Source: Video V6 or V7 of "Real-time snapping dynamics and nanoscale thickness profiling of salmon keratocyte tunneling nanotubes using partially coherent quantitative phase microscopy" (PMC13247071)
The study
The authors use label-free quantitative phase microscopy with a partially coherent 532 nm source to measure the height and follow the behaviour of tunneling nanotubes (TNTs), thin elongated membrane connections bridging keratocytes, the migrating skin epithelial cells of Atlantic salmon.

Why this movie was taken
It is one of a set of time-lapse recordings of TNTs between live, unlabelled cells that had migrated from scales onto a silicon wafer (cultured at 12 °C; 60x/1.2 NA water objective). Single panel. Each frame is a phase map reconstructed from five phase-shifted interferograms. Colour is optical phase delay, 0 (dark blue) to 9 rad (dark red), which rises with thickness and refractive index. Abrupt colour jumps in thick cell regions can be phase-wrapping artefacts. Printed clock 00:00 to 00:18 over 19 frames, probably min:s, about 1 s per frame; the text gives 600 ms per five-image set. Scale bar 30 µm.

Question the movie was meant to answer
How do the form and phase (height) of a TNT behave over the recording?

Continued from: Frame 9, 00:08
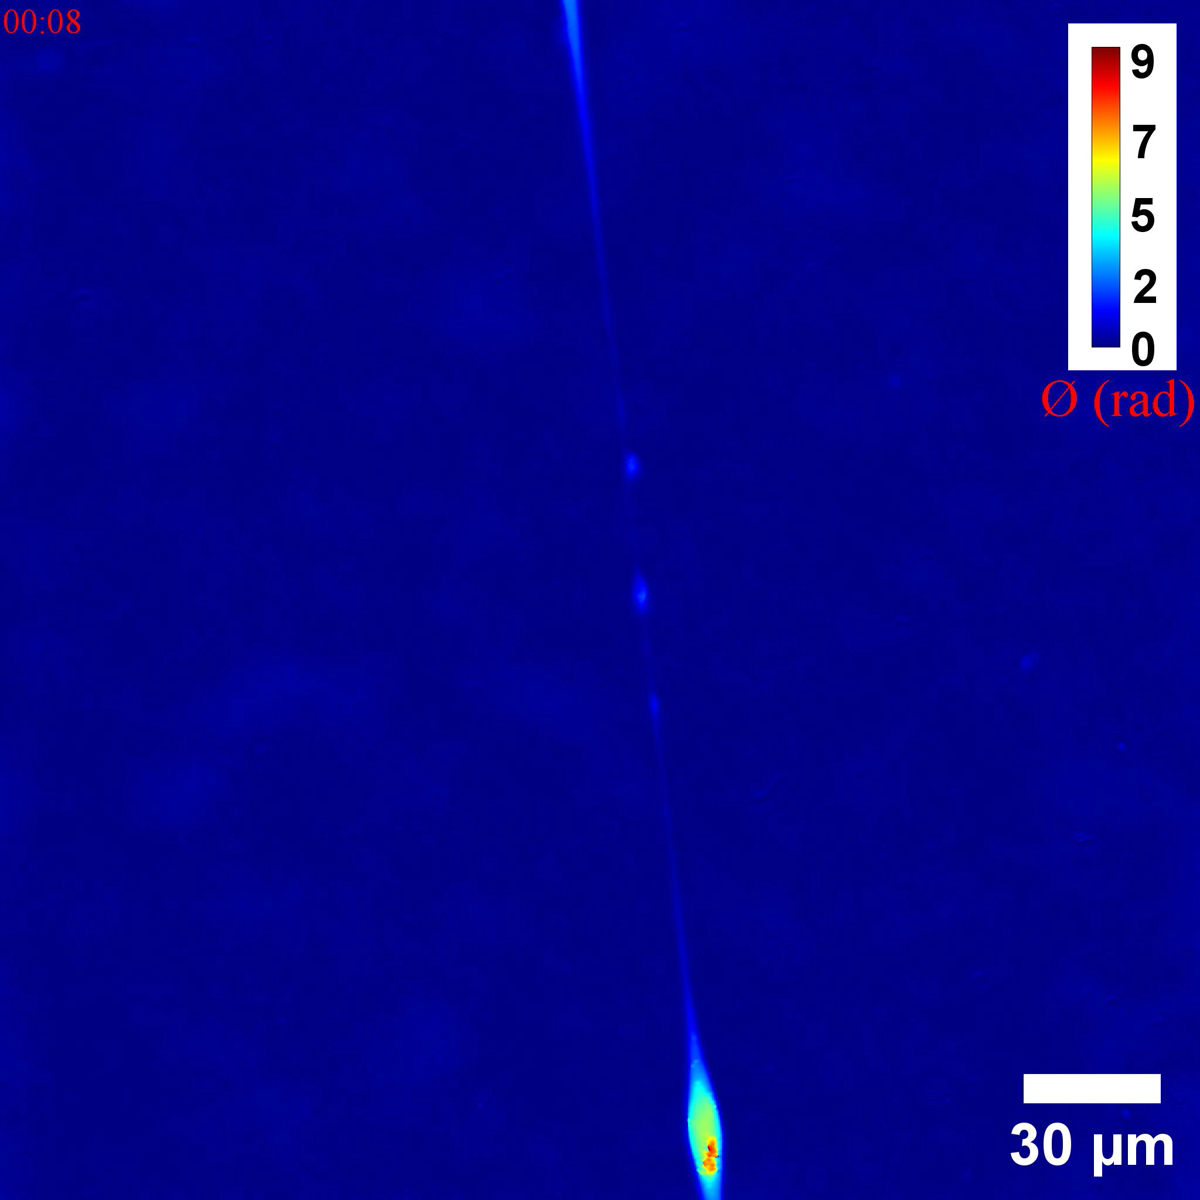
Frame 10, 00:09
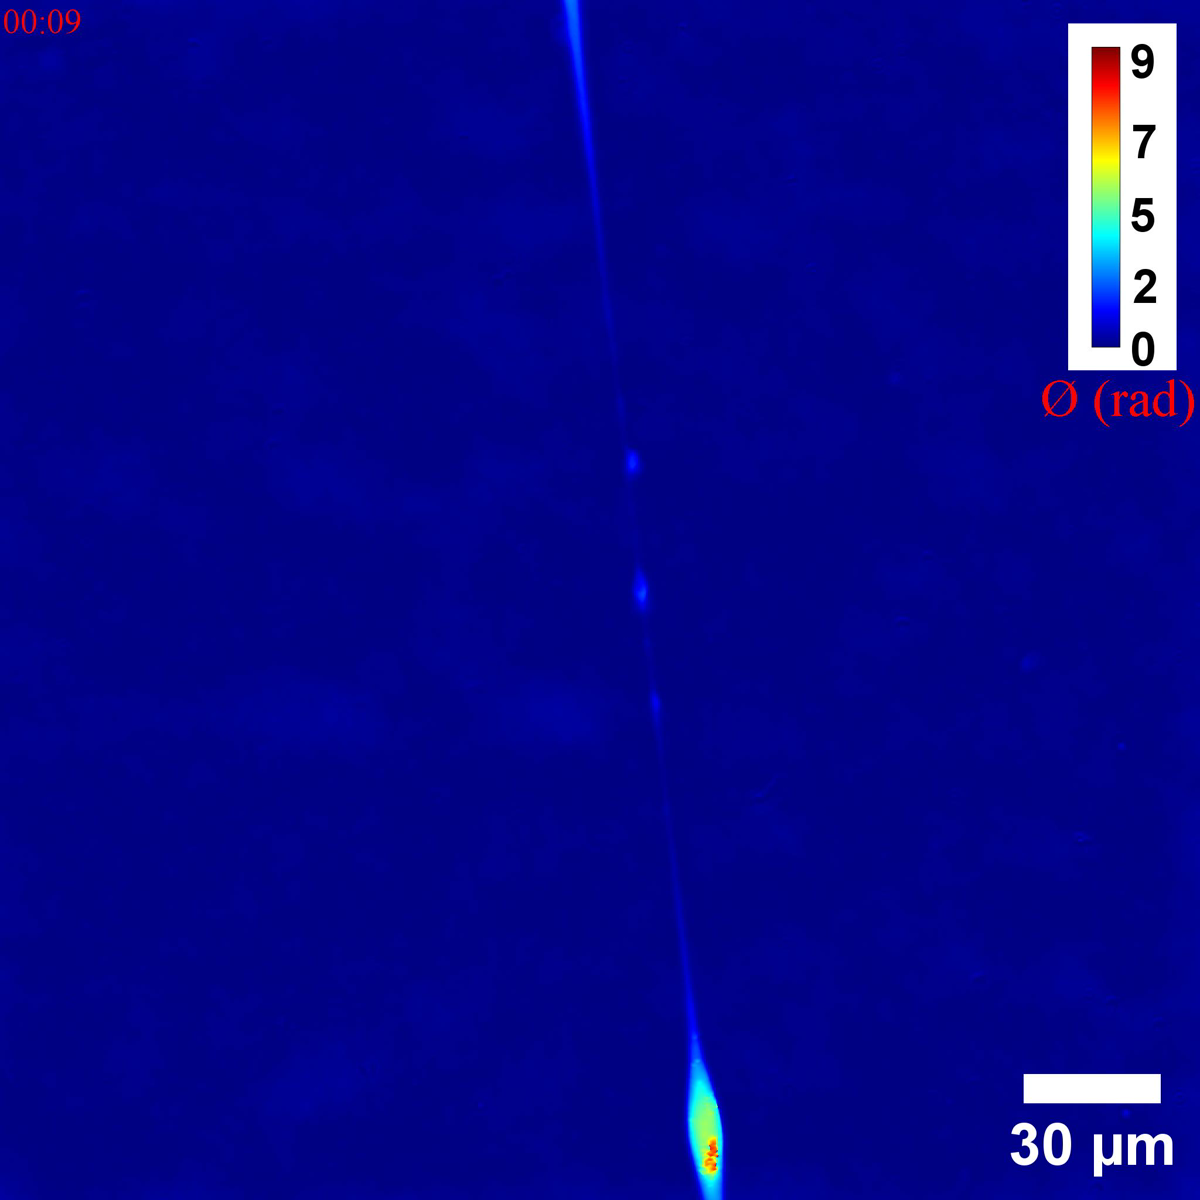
The tether's lengthwise drift continues. The far and middle swellings each move away from the spindle by about 0.6 µm in this second and the nearest by about 0.4 µm, keeping their order. The far and middle ones move together this time, so no further stretch is resolved between them, and the nearest lags by only about 0.2 µm. The shared step again fits material carried along with the membrane or cytoskeleton, though a single step this small is weak evidence.

The spindle, its bumps and most of the tube drift back sideways by a further 0.1–0.2 µm, in the same returning direction as in the second before. The spindle shifts along the axis by only about 0.1–0.2 µm, so the body is still being carried as a unit and lags the swellings lengthwise. The tube stays straight, consistent with maintained tension. The spindle's main body remains near 4–5 rad, and its core is altered mainly in the speckling that phase wrapping could produce, so there is still no evidence of material leaving it for the tube.

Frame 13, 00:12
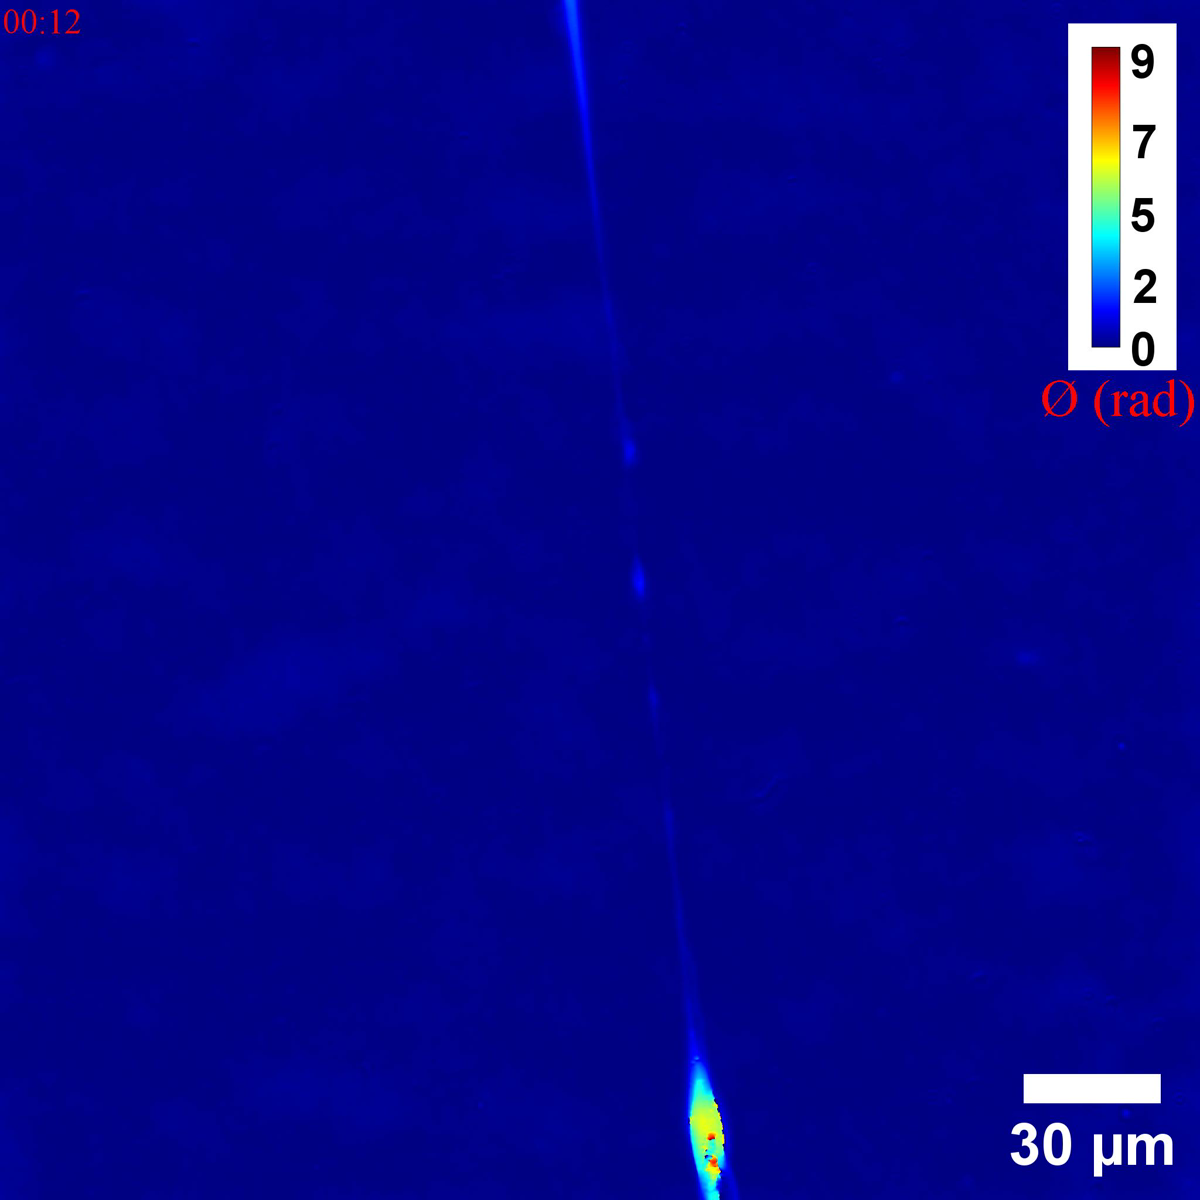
The tether is probably still being stretched under pull, and in the last second something gives. Its two larger swellings advance by a little over 2 µm across three seconds, whereas the faint one nearest the spindle moves about 1 µm, widening the gap between it and the middle one. This supports pull from an unseen partner cell, although a lagging separate cargo remains possible. The spindle follows by roughly half a micrometre over the first two seconds, so it is being towed more slowly than the material far along the tube.

In the last second, the spindle appears partly doubled, with a ragged flank, a fainter displaced outline beside it and a split neck. The likeliest cause is a sudden movement of the spindle during the five exposures of this one phase map, which points to an abrupt loss or jump of tension in the tether. Its body reads about 5 rad instead of 4.3 while its core, its neck and the swellings become fainter. Such widely separated changes are too fast for material drawn back into the cell and fit exposures that no longer match. This frame therefore cannot show that the spindle thickened or the tube thinned.

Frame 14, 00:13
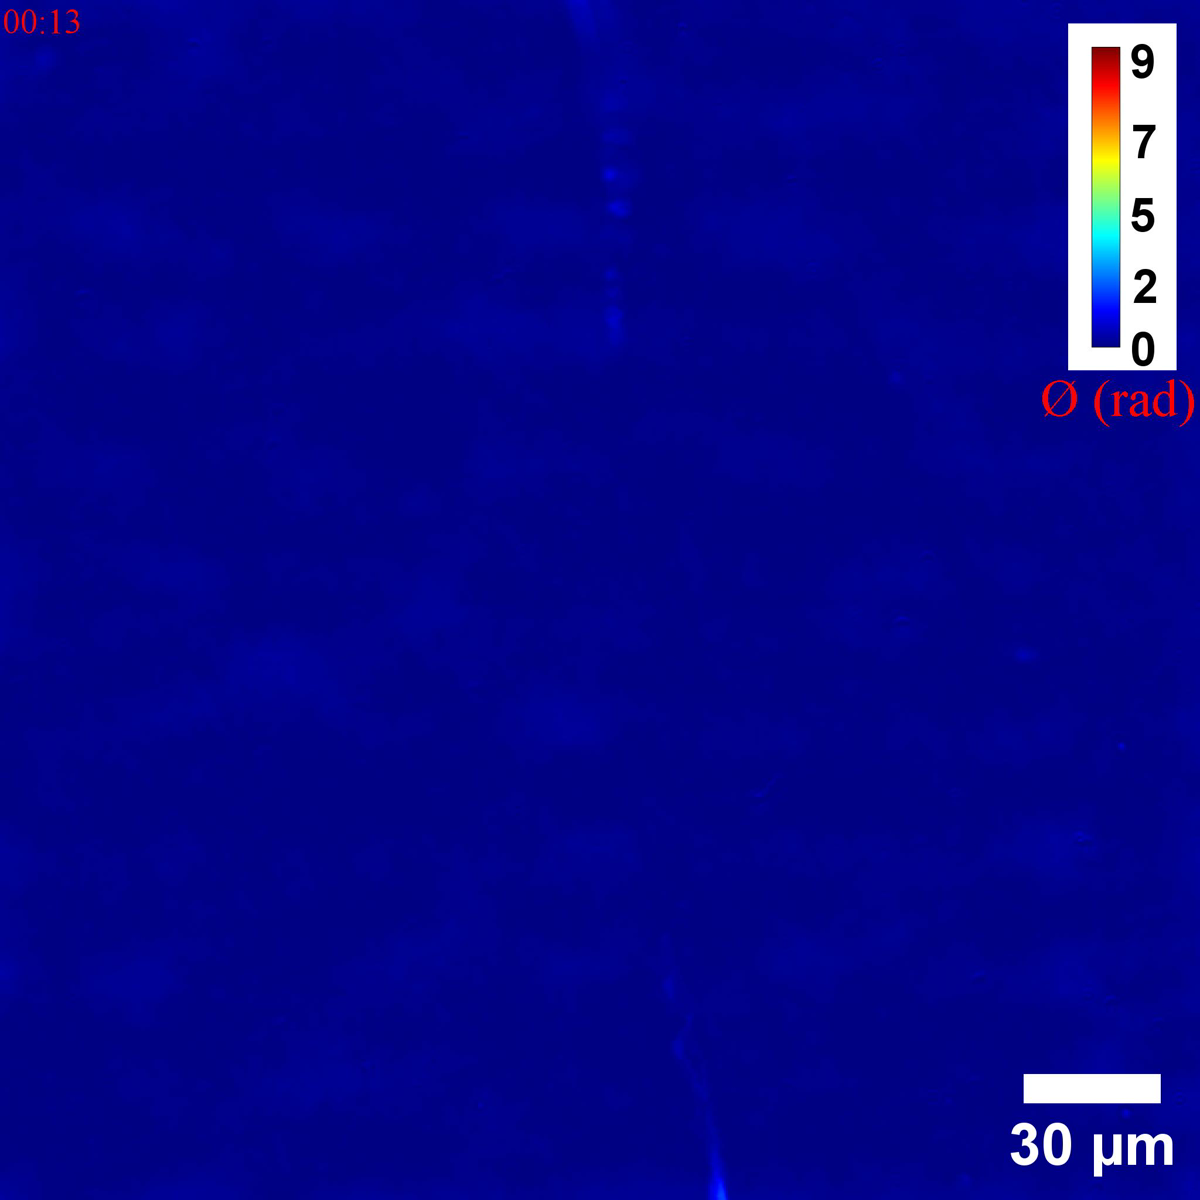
The tether has very probably snapped, and its two ends have recoiled in opposite directions within about a second. The middle of the tube is empty and none of the three swellings is where it was, leaving a gap of roughly 130 µm, while background specks stay in place, so the field itself has not jumped. The spindle has pulled almost or wholly out of view, a shift of more than 30 µm, far faster than keratocyte crawling. Such speed fits passive release of stored membrane and cytoskeletal tension, and supports the earlier reading of a tube under pull. The doubled spindle at 00:12 probably caught the start of this motion.

The spindle-side remnant now trails as a thin, kinked strand, as expected of a slack tube. The opposite remnant appears as two groups of small beads. Their leading members lie about 25–30 µm apart, close to the spacing of the two larger swellings, so these may be those swellings, each caught several times during the five exposures while being carried away; membrane pearling after loss of tension is the alternative. If the first reading is right, the break lay between the middle swelling and the spindle. Phase is unreliable here, and lost focus could also hide part of the tube.

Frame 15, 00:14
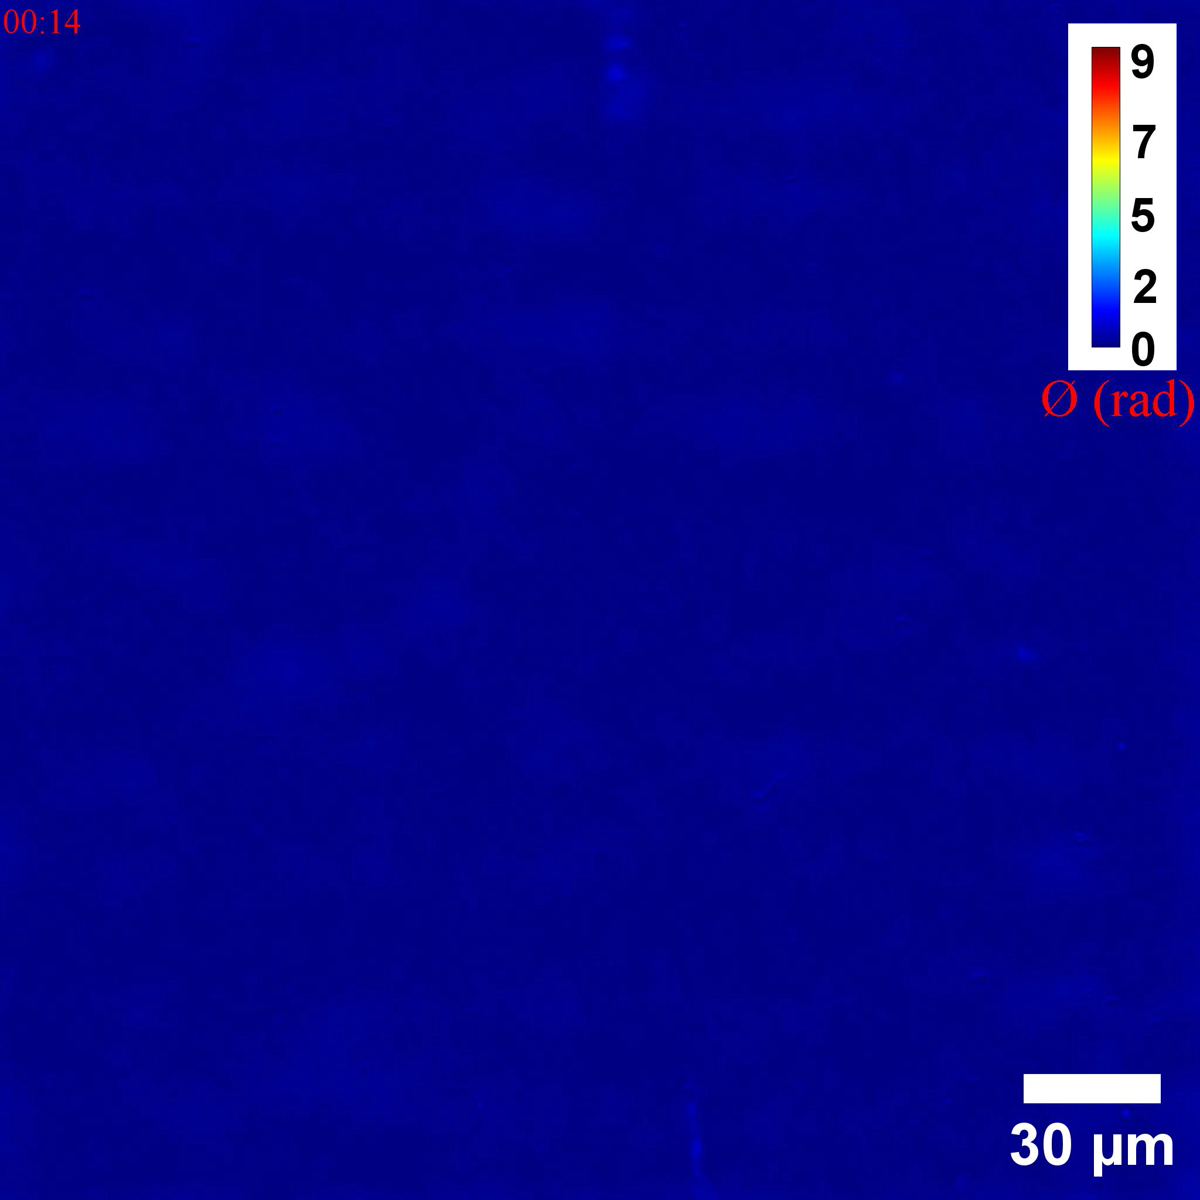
Both remnants of the broken tether are still retracting toward opposite sides, which strengthens the case for rupture. The end of the far remnant has withdrawn by roughly 50 µm in this second and that of the spindle-side strand by about 30 µm, widening the gap to about 200 µm while the background specks stay put. Opposed motion is hard to explain by uniform flow or stage drift. The pace is far above crawling, so stored membrane and cytoskeletal tension is probably still being released against the drag of the medium. The spindle-side strand also shifts sideways by about 5 µm and looks less kinked, though little of it remains in view.

The beads on the far remnant now look less like membrane pearling: their spacing of 6–7 µm is close to the distance a piece moving at this speed would cover between successive exposures, so they are probably repeated images. Height cannot be read from either remnant, and the attached bodies lie out of view.

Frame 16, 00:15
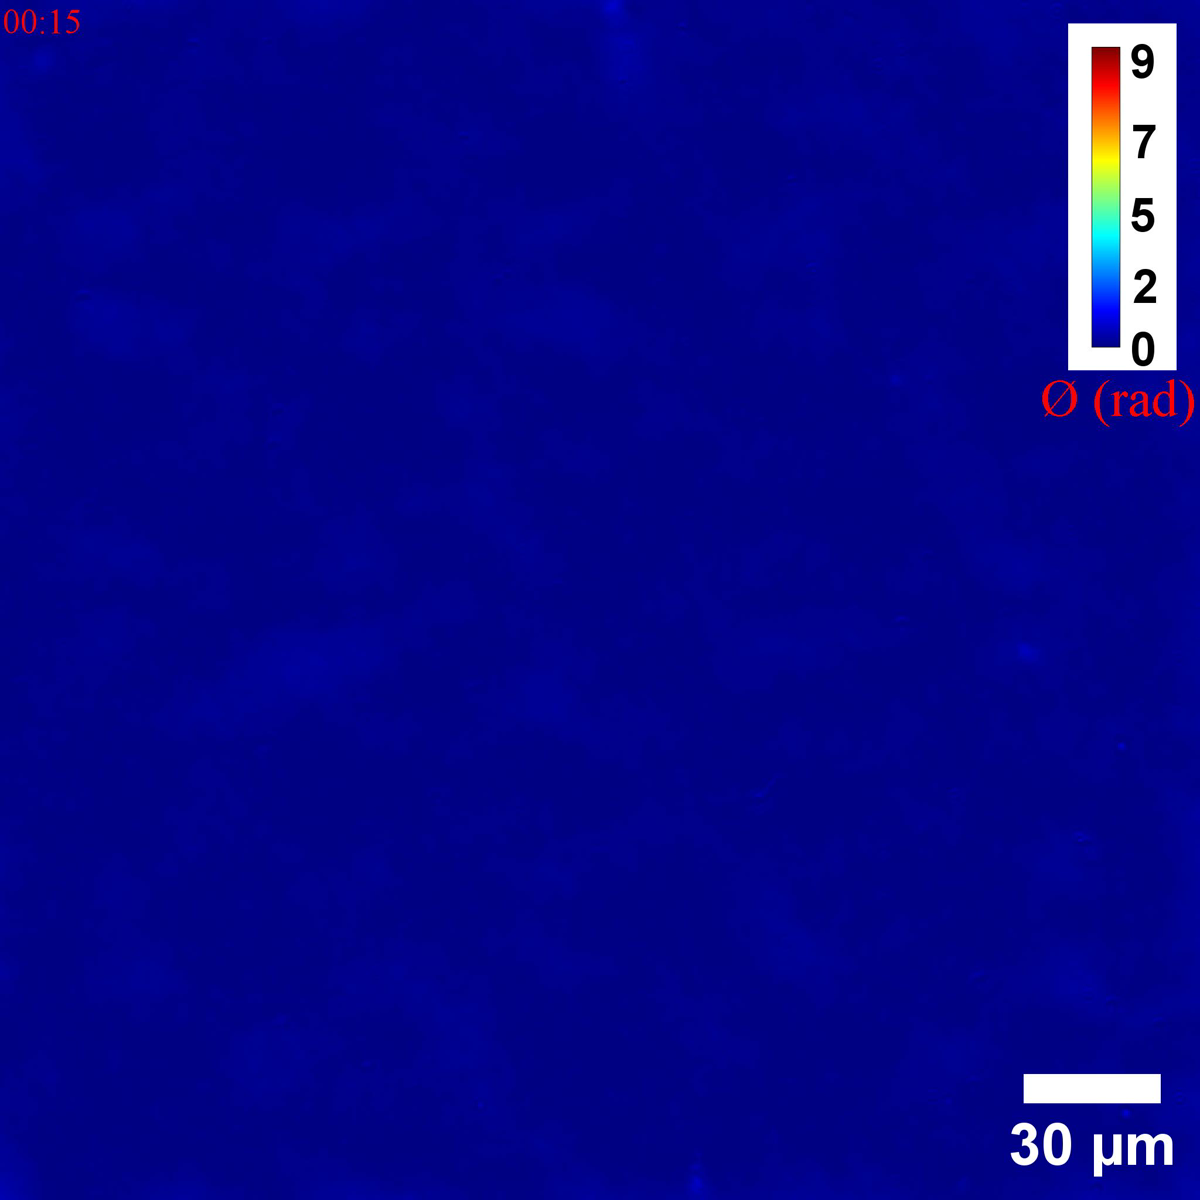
The two remnants of the snapped tether keep withdrawing in opposite directions, but more slowly, as expected when stored tension is running down against drag from the medium. The spindle-side strand retracts by roughly 20 µm in this second, compared with about 30 µm before, leaving only a short tip in view. The end of the far remnant moves back by perhaps 5–10 µm, after about 50 µm in the previous second, and the gap is now about 230 µm. Slowing is more typical of passive elastic or viscous recoil than of steady motor-driven reeling, though two intervals cannot exclude active contraction.

The far remnant is now a faint smear without a clear bead row. That fits the view that the beads were repeated images of a fast-moving piece, but its weak signal makes the end hard to place. No tube is detectable across the gap, so there is no sign of reconnection.

